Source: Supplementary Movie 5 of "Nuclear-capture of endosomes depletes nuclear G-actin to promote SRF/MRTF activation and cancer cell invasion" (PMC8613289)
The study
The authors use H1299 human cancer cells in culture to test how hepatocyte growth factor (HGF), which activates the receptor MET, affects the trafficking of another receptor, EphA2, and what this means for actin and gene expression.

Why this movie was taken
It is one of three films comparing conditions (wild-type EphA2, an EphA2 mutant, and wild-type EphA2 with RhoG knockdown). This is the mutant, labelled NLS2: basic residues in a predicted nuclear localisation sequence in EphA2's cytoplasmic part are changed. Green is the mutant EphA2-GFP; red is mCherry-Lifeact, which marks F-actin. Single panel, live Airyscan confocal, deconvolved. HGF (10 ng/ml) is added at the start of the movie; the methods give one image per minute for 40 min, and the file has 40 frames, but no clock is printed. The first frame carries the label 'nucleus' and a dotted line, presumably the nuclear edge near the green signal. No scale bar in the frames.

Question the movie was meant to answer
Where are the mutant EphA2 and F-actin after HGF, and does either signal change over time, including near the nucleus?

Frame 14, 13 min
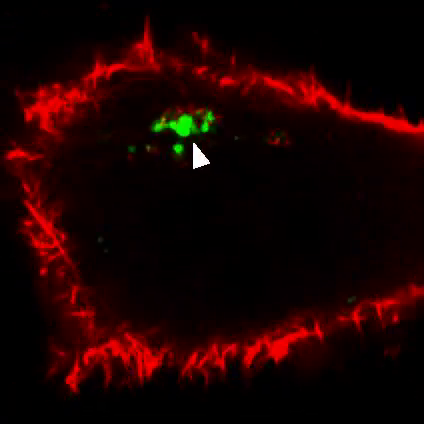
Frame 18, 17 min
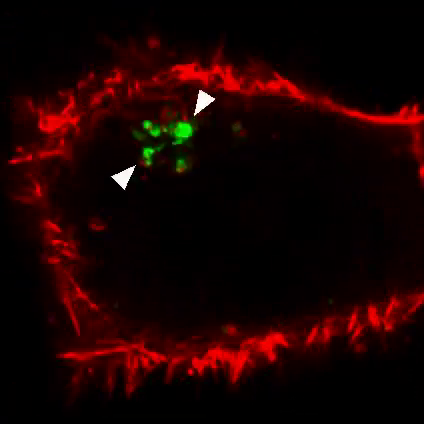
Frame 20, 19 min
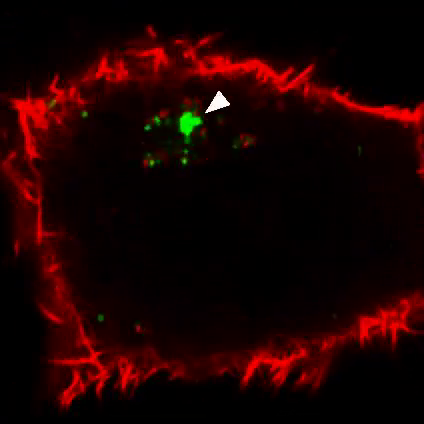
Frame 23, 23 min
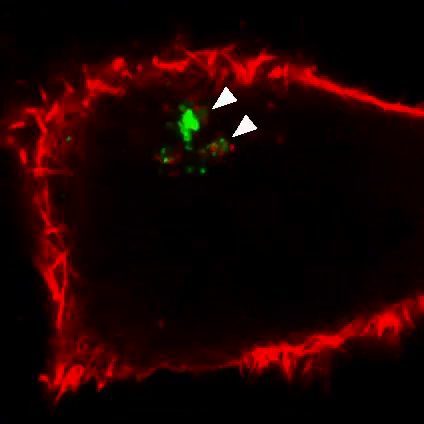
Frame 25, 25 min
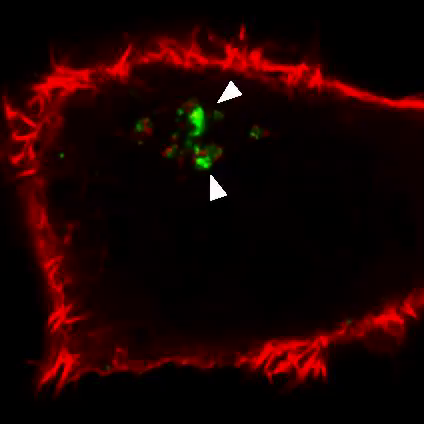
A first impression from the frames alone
Two successive mixed Lifeact-EphA2 groups seem to move slowly inward along the same path. The notes treat the outlying cluster as one group or several. Read by eye across the sheets, it looks like two inward runs. One group starts far from the hub at 11-13 min, is nearer at 14-17 min and close to it at about 21 min. A faint new group is then back near the original distance at 23 min and works inward through 24-33 min. Each run covers very roughly a tenth to a seventh of the field in about 10 min, opposite in direction to the retreating side margin, so simple stage drift does not explain it. A mixed group also sat near the same starting place at 0 min. Averaged over minutes this seems slow for uninterrupted microtubule-motor transport. It could be stop-start transport, drift with actin flow, or a repeating entry route for receptor taken up at the far cortex. Near-disappearance at 18 min and one-minute sampling leave identity unproven.

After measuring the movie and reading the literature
Receptor–actin spots drift toward a cell's hub
In one cancer cell, a small group of receptor-carrying and actin-labelled spots moved about two and a half micrometres toward the main receptor cluster in about ten minutes, and an earlier group may have followed nearly the same line, though the linking of that earlier group is uncertain.

Cells gather internalised receptors into a cluster beside the nucleus. In this film of the EphA2 NLS2 mutant after HGF, the first reader saw two groups of mixed receptor and actin spots creep toward that cluster in turn. The evidence supports the later one; the earlier, and so the pair, is uncertain.

The test that matters most came out against the pair. An automatic tracker found two successive inward tracks from nearby starts at 1 of 8 step limits relative to the hub and 0 of 8 relative to the nucleus. The low shuffle probabilities obtained earlier belong to that one setting, in a sector picked after looking. A detector without linking put the break in the wrong place. The first group nearly disappears in frame 19, and several groups coexist in frames 21-23, so it may be a relay.

Linked by hand, group 1 (frames 12-23) closed on the hub from 91 to 40 pixels and group 2 (frames 24-33) from 66 to 45, and both trends remain after registration to the nucleus. Group 2 was also found automatically at 6 of 8 hub settings, but fully at only 3 of 8 nuclear settings. At my estimated scale the moves are about 5.4 and 2.6 micrometres, at about 0.5 and 0.25 micrometres a minute, with reversals.

The mechanism is untested: no microtubule marker, no drug, one plane, one frame a minute. Stop-start motor transport is the likeliest reading, because tracked endosomes elsewhere rest and then move inward in fast bursts (PMC3167862), and a slow average hides this. The shared line may only reflect the strip between nucleus and cortex. An entry route from the far cortex is weak: neither group traces back to it, and in frames 11-13 a green arm and then a faint green line reach out from the hub toward the first group.

It did not visibly repeat: the wild-type cell had 15 inward and 13 outward tracks, the RhoG-knockdown cell 4 and 1. Only one NLS2 cell is available.

The paper makes centripetal transport of wild-type EphA2 a main claim, and its figures for this experiment and this mutant (Figs 3 and 6a, Supplementary Figs 1 and 5) show no tracks. NLS2 reduces nuclear delivery without abolishing it (Fig. 3h), so inward movement of this mutant is expected. What is left is one example of a known behaviour, of low interest.

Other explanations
1. Different groups entering and leaving one focal plane in a narrow strip, read as runs: 0.30 (raised from 0.20). For: near-loss at frame 19, coexisting groups in frames 21-23, 1 of 16 settings gives the pair. Against: frames 24-33 link by hand with median step about 6 px and run 2 is found at 6 of 8 hub settings.
2. Drift with actin retrograde flow: 0.08. For: 0.24-0.48 um/min is a plausible flow rate (general knowledge). Against: reversals, steps to 2.5 um/min, and run 1 moves alongside the upper cortex (nuclear y slope -0.04 px/frame). Actin flow itself was not measured.
3. Repeated entry route from the far cortex: 0.05. For: at the 22 px setting the two starts lie about 5 px apart relative to the hub; mixed spot near the cortex in frames 35-36. Against: neither run traces to the cortex; in frames 11-13 a green arm extends outward from the hub and a faint line (6-29 grey levels, against 0-3 in frames 9-11) joins hub and group, so material may have come from the hub.
4. Stage drift or hub movement alone: 0.02. The hand-linked trend stays after nuclear and hub registration, but the automatic inward excess is seen only relative to the hub, so hub motion may inflate it.
Identity caveat, separate from motion: red could include bleed-through or lysosomal mCherry; not tested.

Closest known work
Nearest opened: PMC3167862: Rab5 endosomes rest, move short distances and make inward dynein-driven bursts. Same stop-start inward behaviour; different cells, 28 frames/s, no EphA2 or actin. Left as new: only that such movement is seen with NLS2 EphA2 and Lifeact in one cell.
PMC8613289 (source, opened): same receptor and cells, centripetal transport of wild-type EphA2; no tracking of NLS2.
PMC3098849 (opened): movement of EGF endosomes toward the cell centre needs microtubules and actin; different receptor, HeLa.
PMC4560775 (opened): EphA2 cycles through the Rab11 pericentriolar endosome; COS-7, no actin.
PMC5469940 and PMC5355957: search-result abstracts only.

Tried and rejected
Robust automatic recovery of two runs: failed (1 of 8 hub settings, 0 of 8 nuclear settings). General inward bias: not found in WT (15 in, 13 out); siRhoG 4 in, 1 out is too few. Third run at frames 1-5: not supported. Break at frame 23-24 without linking: not found. 16 px linking: run 1 missed, run 2 merged with earlier groups as frames 20-32. Origin at the far cortex: not seen. Drift as the whole cause of the hand-linked trend: rejected.

